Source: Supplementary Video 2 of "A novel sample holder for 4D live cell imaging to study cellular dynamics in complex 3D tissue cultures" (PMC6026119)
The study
The authors 3D-print a holder that hangs a permeable membrane insert just above a glass bottom dish, so that living human lung co-cultures can be filmed by confocal microscopy without fixing the cells or removing the membrane.

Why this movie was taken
It applies the holder to the three-cell-type model, with no particles added. Human A549 epithelial cells (cyan; Hoechst or Vybrant DiO, which one is not stated for this movie) and monocyte-derived macrophages, MDM (red, Vybrant DiD), were seeded on the upper (apical) side of a membrane with 3 µm pores; monocyte-derived dendritic cells, MDDC (green, Vybrant DiI), on the lower (basal) side. Colours are false colours. Single panel: an Imaris 3D rendering of confocal z-stacks (2 µm slices), one every 20 min. The viewing angle and displayed channels differ between first and last frames. Lines are cell tracks coloured by time, purple to yellow. Printed clock: 0 to about 15 h 40 min. Scale bar 50 µm.

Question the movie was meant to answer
How, and in which directions, do the macrophages and dendritic cells move in the living co-culture over time?

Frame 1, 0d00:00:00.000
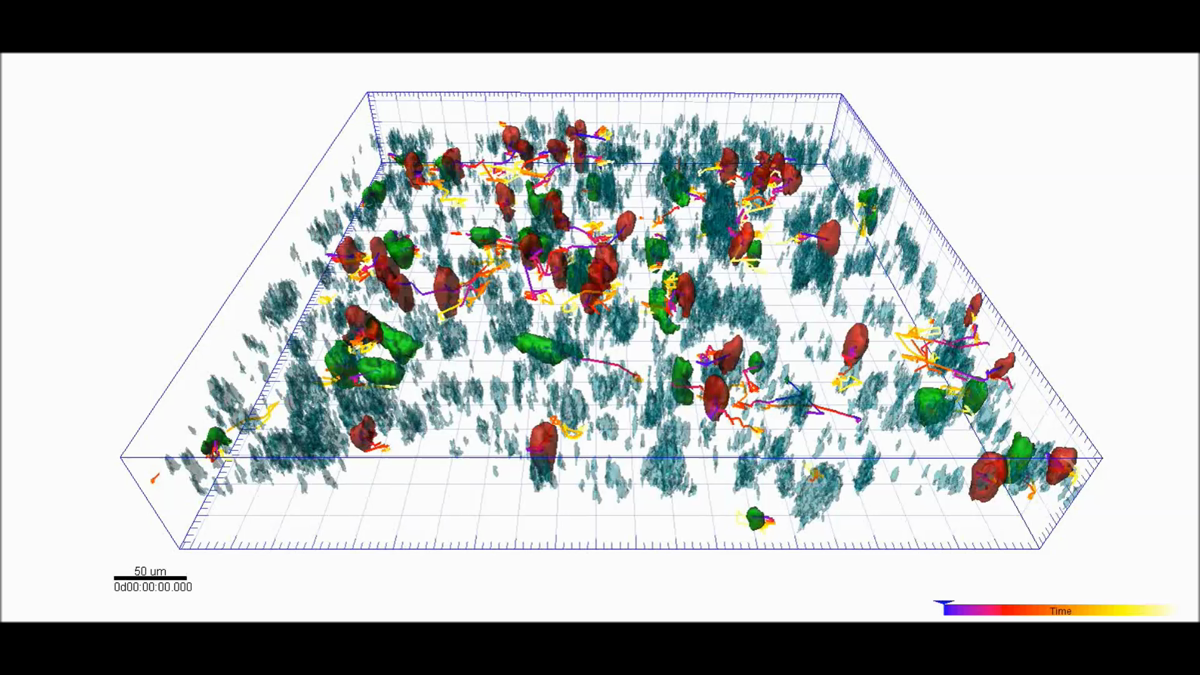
This is a reduced model of the human airway wall. A549 cells stand in for the alveolar epithelium, macrophages (MDM) patrol its apical surface, and dendritic cells (MDDC) sit beneath it on the basal face of the membrane. In the lung, macrophages crawl over the epithelium clearing debris, while dendritic cells sample antigen, sometimes by extending processes between epithelial cells. The 3 µm pores could admit such processes, and a deformable leukocyte might squeeze through if its nucleus can. With no particles added, the movie probes baseline motility: how far each cell type wanders, and whether either crosses the barrier.

At time zero, both immune cell types are scattered singly and in small clusters among the A549 cells. The A549 signal is patchy, but uneven labelling could produce this, so the gaps need not be bare membrane. The MDM are mostly compact ovoids, though axial blur probably exaggerates their height; the MDDC are more varied, some rounded, others elongated as if polarised for crawling. Several MDM and MDDC overlap, but this oblique view cannot separate contact from lying on opposite sides of the membrane. The tracks, already drawn for later times, preview mostly short, tangled local wandering with a few longer, straighter runs, and no obvious common direction.

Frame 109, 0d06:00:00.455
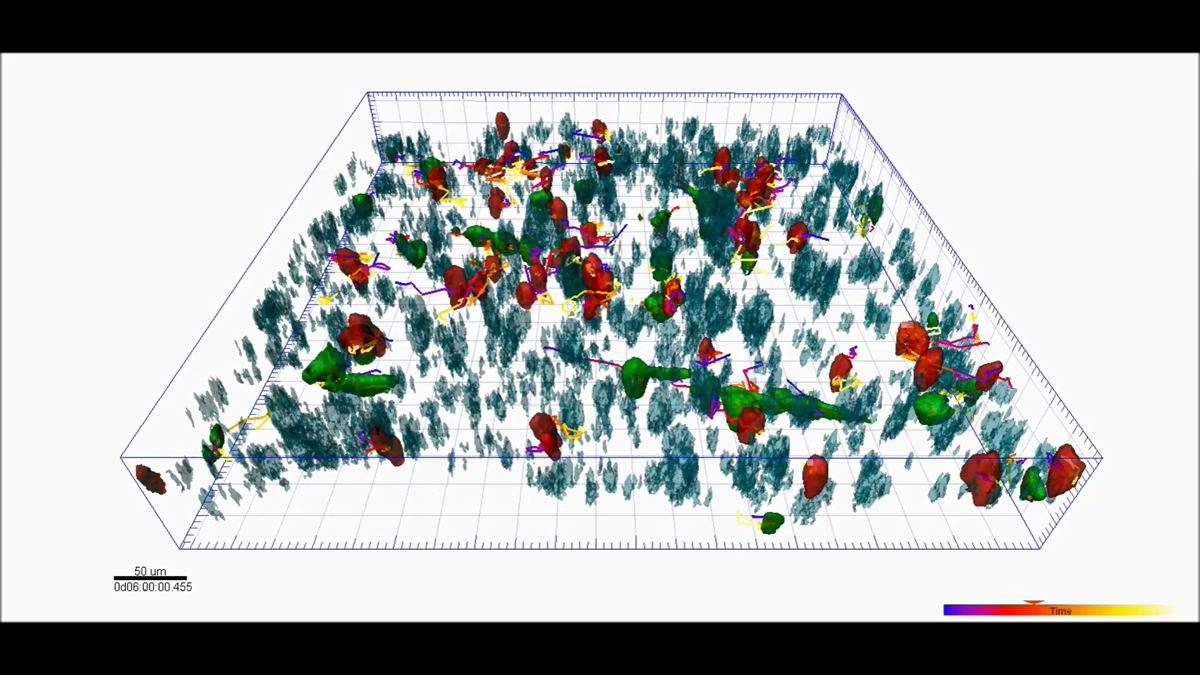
Over these six hours, both immune cell types crawl without a shared direction, while the A549 patches stay within a micrometre or two laterally, so this is individual migration rather than drift. The clearest mover is the central MDDC: it glides roughly 60 µm in about four hours as an elongated, polarised cell, near 15 µm per hour, then stalls, its body rounding while a thin process stays extended ahead. This alternation of run and pause probably reflects actin-driven protrusion followed by slow rear retraction, perhaps while the process probes its surroundings. Ahead of it, two MDDC bodies joined by a thin strand appear within the first 20 min and spread into a long stretch. They appear in the interior and at full size, and detected MDM and MDDC signal rises generally at that step, so they probably crossed the detection threshold rather than arrived by crawling. A smaller upright MDDC creeps up against this stretch between about three and five hours, so a local cluster begins to form.

Some MDM also travel: one reaches a neighbour within about two hours and lingers, while near one edge others move inward; many just jostle locally. MDM newly visible at the margins may have entered the volume or crossed the detection threshold. No passage through the membrane is demonstrated.

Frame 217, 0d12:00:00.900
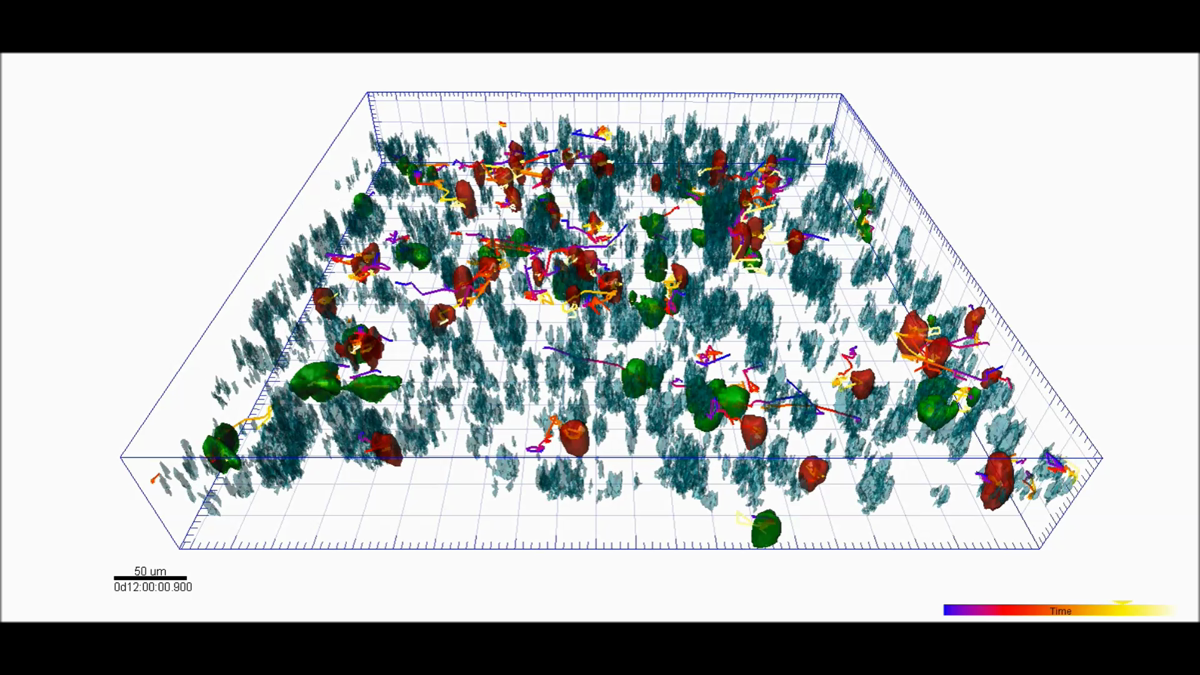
Near the centre the MDDC now settle into rounded bodies, while elsewhere one MDDC still crawls actively and the MDM keep making short local excursions. The central MDDC, stalled at six hours, shortens its leading process to a stub by about eight to nine hours and then barely moves. Its neighbour's long stretch pulls in its far end, fastest between six and seven hours, and leaves adjoining bodies packed against the upright MDDC, which favours several touching cells over one spread cell. Probably actin protrusions and adhesions are being dismantled while cortical tension rounds the bodies; dendritic cells often alternate running and pausing, but phototoxic stress could look similar.

Rounding is not universal. A pair of elongated MDDC near one edge largely holds its shape and place, perhaps firmly anchored; one member vanishes for a single time point and returns unchanged, so brief losses can be failed detection. Beside it, another MDDC enters at the margin at 9 h 20 min, crawls inward until it touches the pair at 10 h 40 min, then turns round and is back at the margin by twelve hours. Such a reversal within three hours suggests exploratory crawling rather than directed migration.

One MDM leaves its cluster in the last hour, while another near the pair shuffles on the spot. The A549 patches stay put, still arguing against drift, and still no membrane crossing is demonstrated.

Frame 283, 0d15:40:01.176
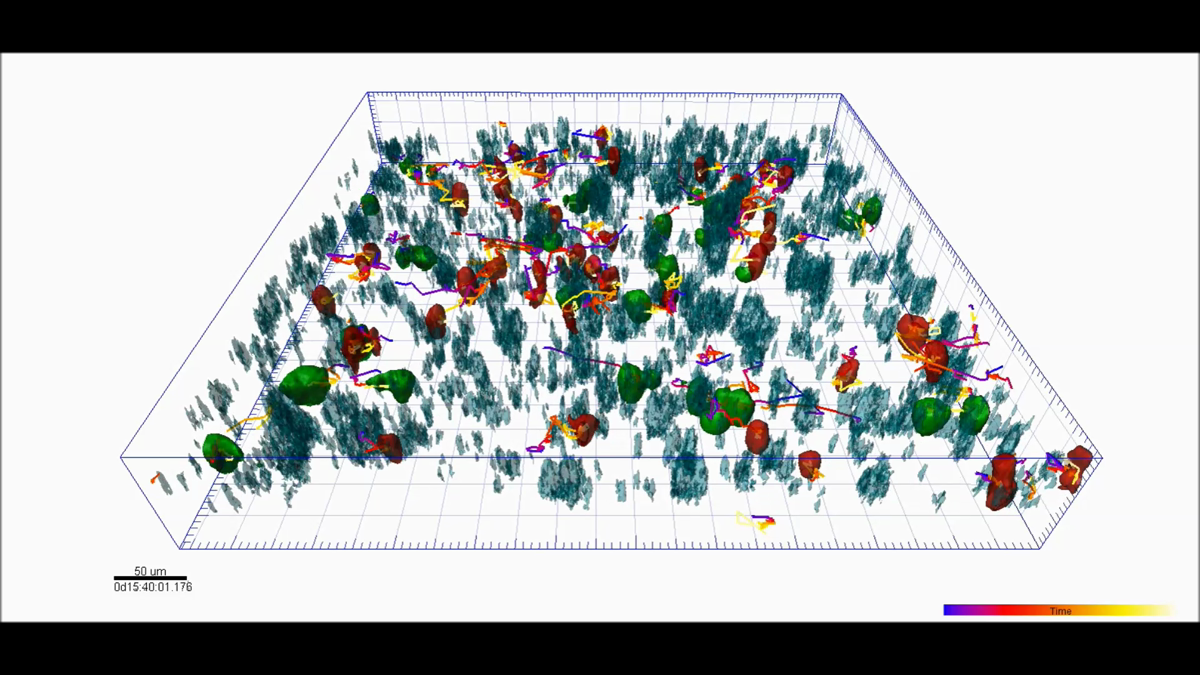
The co-culture ends with MDM and MDDC still moving locally and without a common direction, while the central MDDC and the rounded bodies clustered next to it stay nearly stationary. Rounding is not terminal, though: an MDDC at the side margin lengthens around 13 to 14 h and rounds again by the end. At the front margin, a compact MDDC is lost at 13 h 20 min, returns at 13 h 40 min, looks tall and spread by 14 h 20 min, and is gone by 15 h. Only the part inside the imaged volume is shown, so these jumps could be one cell moving in and out across the boundary as well as true spreading; nothing indicates that it died.

Near another edge, two MDDC that have stood side by side since the start drop out and reappear in the same places, look joined at 13 h, and are two rounded bodies again by 14 h 20 min. They are best read as neighbours touching and parting, not as a dividing cell, since MDDC are largely non-dividing.

The elongated MDDC pair I suggested was firmly anchored parts by about 14 h, rounding and shortening by the end, so that anchorage was at most temporary.

The MDM mostly shuffle or change shape in place. Several overlap MDDC in this view, but contact across the membrane remains unproven, as does any crossing.

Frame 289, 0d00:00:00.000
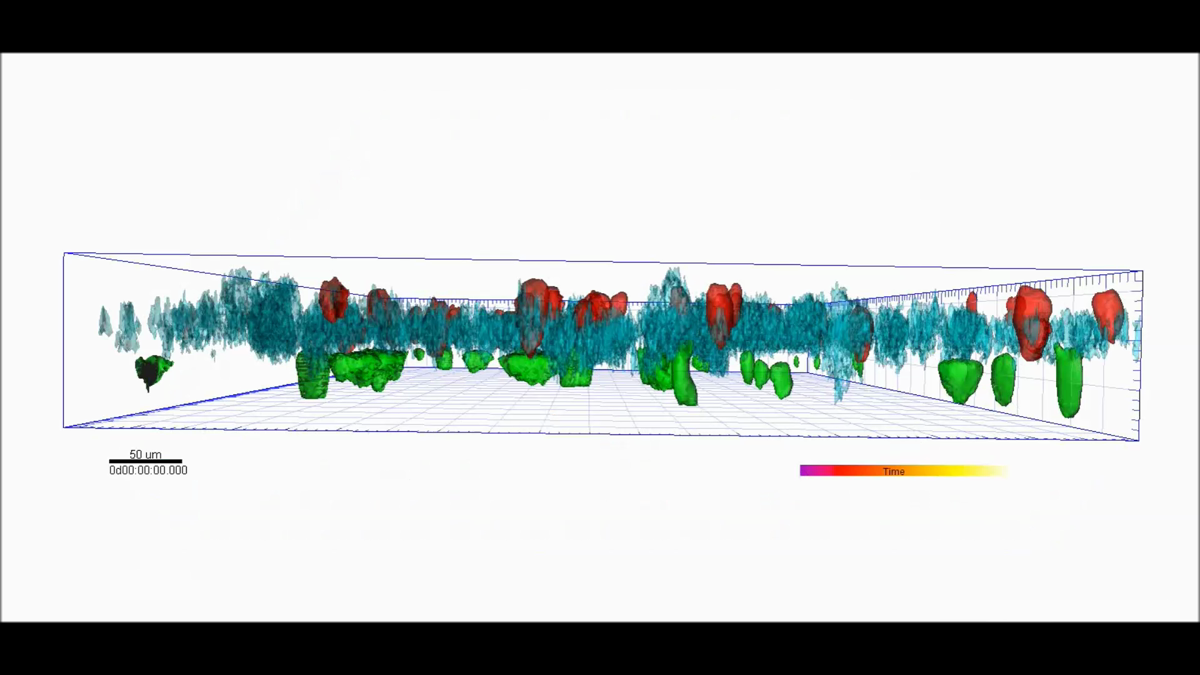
The clock has returned to zero, so this is the starting arrangement seen from the side, not a further response. The co-culture begins as an ordered barrier: MDM sit on or among the A549 cells, while MDDC hang beneath them, so each immune type is still largely on the side where it was seeded. Several MDDC have flattened tops at a common level and bodies tapering below, as expected of cells adhering to the underside of the unlabelled membrane.

This view suggests that at least some MDM–MDDC overlaps in the oblique view were cells stacked at different depths rather than touching. Some MDM reach down through the A549 band, and a tall central MDDC reaches up to its lower edge. These could be cells nestling between epithelial cells or a process entering a pore, but axial blur stretches every cell, so neither contact nor crossing is established. Later side views must show whether this layering persists.

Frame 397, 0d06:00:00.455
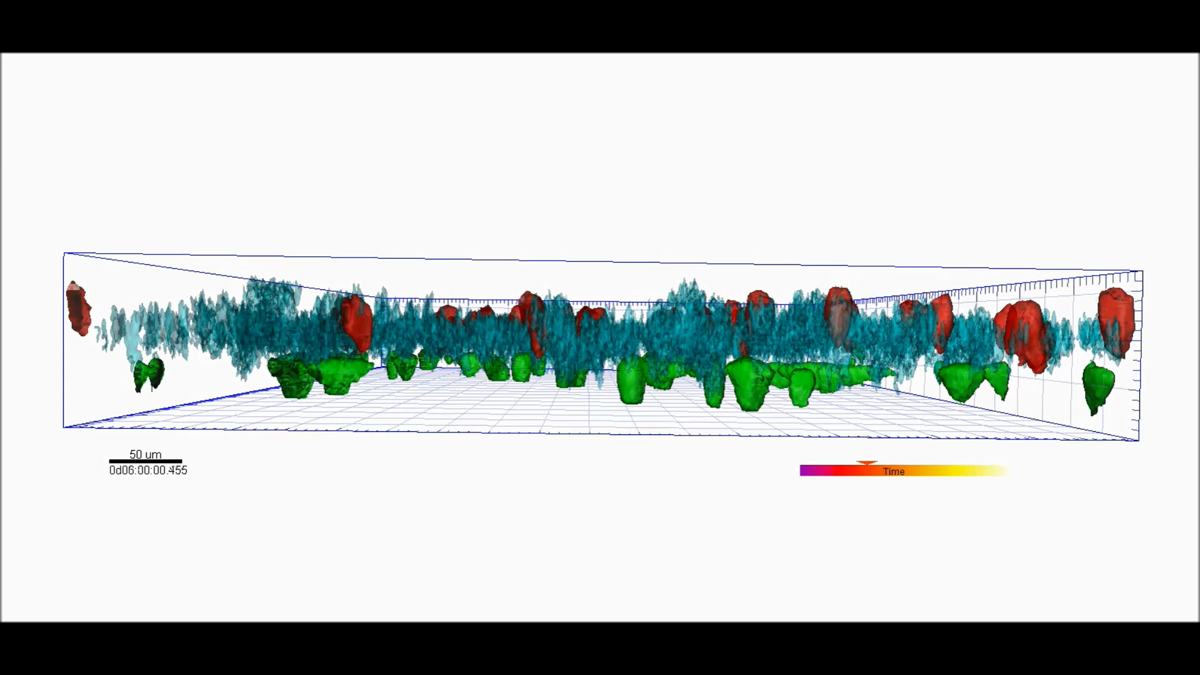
Over the first six hours the barrier keeps its layered order: MDM and MDDC cell bodies crawl sideways within their own layers. Because the side view keeps the two levels apart, it strengthens the idea that many overlaps seen obliquely were stacked cells, though a process too thin or dim to be rendered could still cross a pore.

The closest approach is near one edge during the first two hours. There a tall MDDC holds its upper tip in the base of the A549 band while, from 20 min to one hour, an MDM spreads over it and their outlines meet; the MDM then rounds up, the MDDC tip narrows to a point by 1 h 20 min, and by two hours it has withdrawn below the band. This looks like a brief approach of two probing cells, although axial blur and line of sight could create the meeting. The MDDC lengthens downward again by four hours, so its height is not a steady advance toward the pores. Elsewhere beneath the membrane, MDDC signal extends within about three hours into a thin stretch pressed against the underside, as expected of adherent, spreading cells.

Among the A549 cells, a large MDM near that edge repeatedly changes shape, and its lower lobe reaches the base of the epithelial band, level with MDDC tops. It is probably probing between A549 cells, although perspective and axial blur could exaggerate this reach. New MDM appear at the apical level, consistent with lateral entry rather than ascent from below.

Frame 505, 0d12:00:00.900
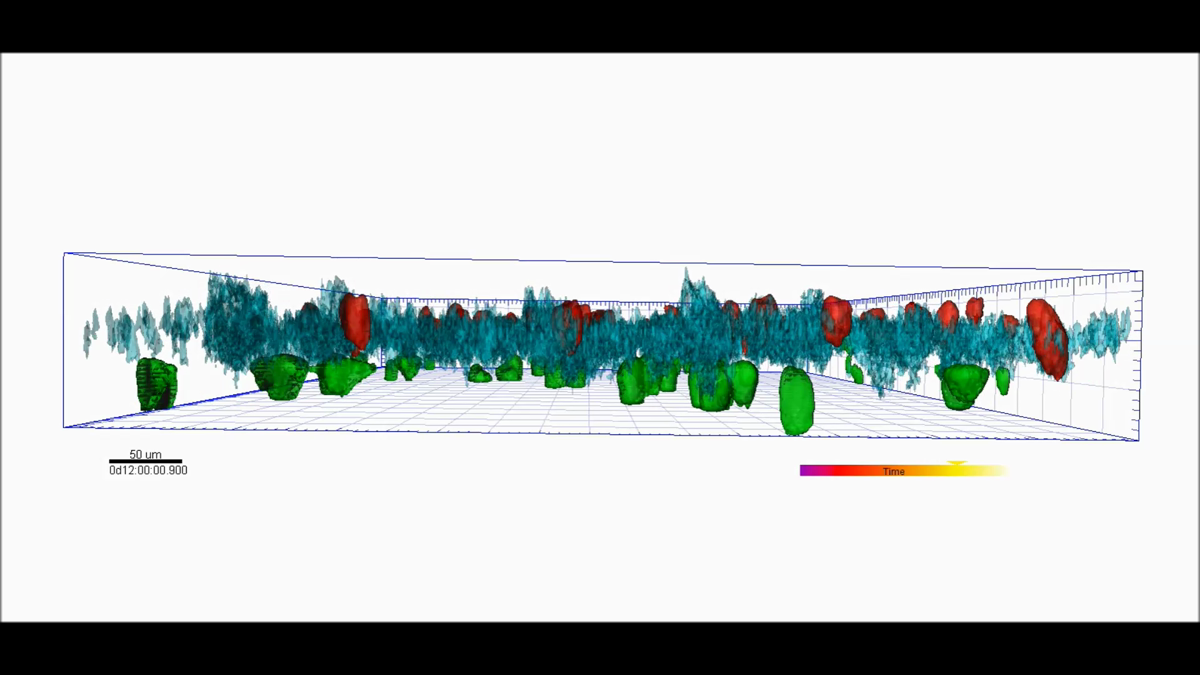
The barrier keeps its two-layer order to twelve hours: MDM and MDDC reshape and move within their own levels, and neither cell type's body passes through. The thin MDDC stretch under the membrane contracts into compact bodies by about eight hours, supporting the earlier reading of withdrawn protrusions. Most MDDC keep their tops at the membrane level while rounding, so they probably remain attached. One MDDC at the front margin appears larger over the last two hours. It is cut by the front face of the imaged volume, and at twelve hours it spans from membrane level to the floor, so more of an attached cell has probably moved into view, with perspective making it look deeper; partial detachment is possible.

The closest approach to crossing is fleeting: at ten hours a small speck of MDM signal sits at the top of an MDDC, then disappears. It could be a probing process in a pore, or merely axial blur or segmentation noise. The large MDM near the other edge still reaches the base of the A549 band, and a thin strip of MDDC signal lies level with its tip until shortly before eleven hours. At the side margins, MDM and MDDC appear and disappear within their own layers, favouring lateral traffic.

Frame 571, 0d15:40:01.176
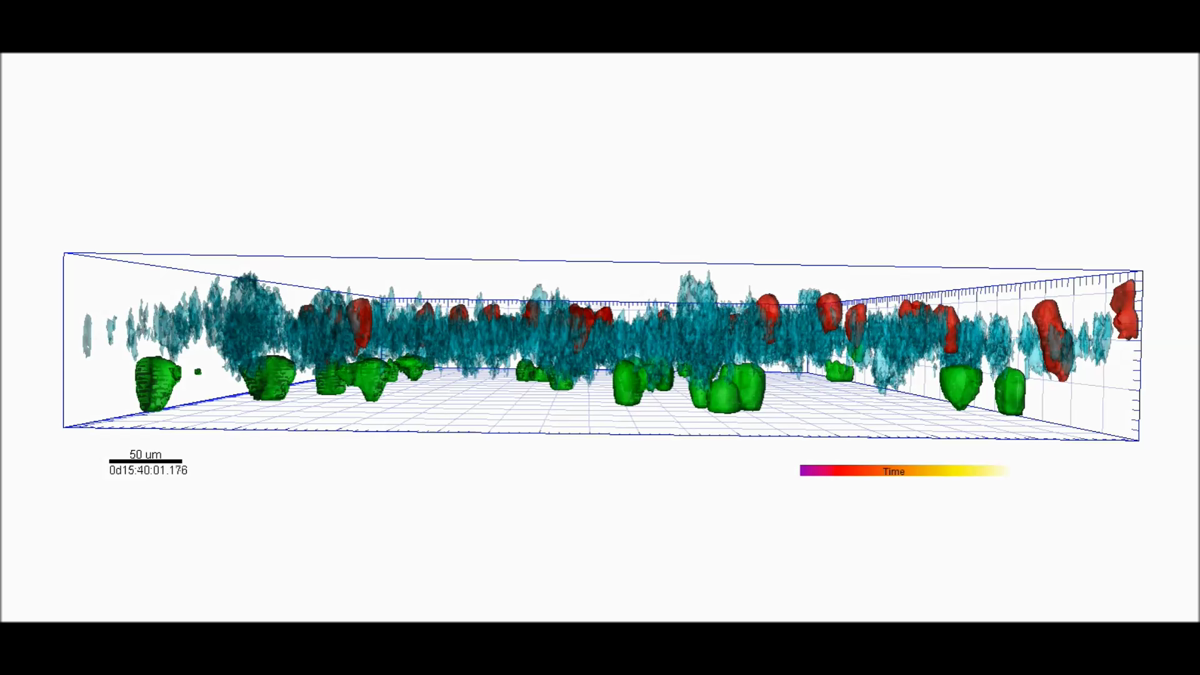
The barrier keeps its two layers to the end: MDM and MDDC change shape and neighbours, but no cell body changes sides. Their motility therefore appears mainly lateral, with one possible exception. The low MDDC near the front margin first looks short and close to the membrane at 12 h 40 min, is missing at 13 h 20 min, then at 13 h 40 min sits lower and is cut off at the volume's floor. By 14 h 20 min it spreads upward with an arm, and by 15 h it is gone. Because it lies within a few micrometres of the front boundary throughout, crawling in and out sideways can explain its changing size and its disappearances; its lowered top at 13 h 40 min also allows partial detachment.

The closest approach between layers lies beneath an MDM that separates from a neighbour. Small pieces of MDDC signal there reach the lower A549 band, perhaps a thin, broken-up process entering a pore, though axial blur could place them too high. The large edge MDM still has its tip at the band's base, about level with MDDC tops, while another appears intermittently at the side margin, as lateral traffic would.

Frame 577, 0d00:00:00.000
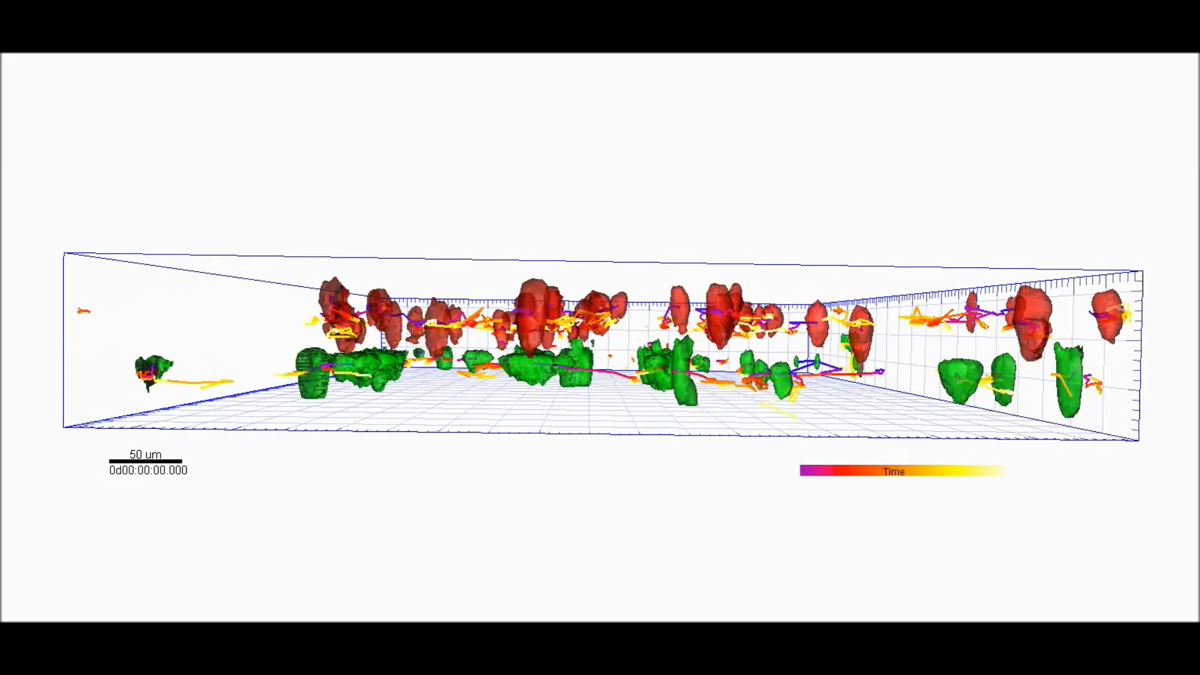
The clock has returned to zero with the A549 signal hidden and the tracks restored, so this summarises the whole recording from the side rather than showing a new response. Both immune cell types appear to migrate mainly along their own surfaces: MDM and MDDC tracks form two flat bands. MDM paths are mostly short and tangled, whereas some MDDC make straighter runs of tens of micrometres, probably persistent crawling along the membrane's underside. The exception is near the rear, where late, nearly vertical track pieces climb through the gap along a narrow upright piece of MDDC signal already present at time zero; this could be a process extending and retracting, or a segmented fragment jumping in height.

Later track segments lie slightly lower in both bands. The A549 layer sank along with both immune layers in the preceding side view, by roughly 5 µm and mostly before six hours, so this is sample or focus drift rather than coordinated descent. One late MDDC path slopes further down, compatible with either partial detachment or crawling toward the viewer.

Without the A549 cells, the lower tips of several MDM come close to MDDC tops. Tracks follow segmented bodies, so most thin processes in pores would leave no trace here, and axial blur could narrow the gap.

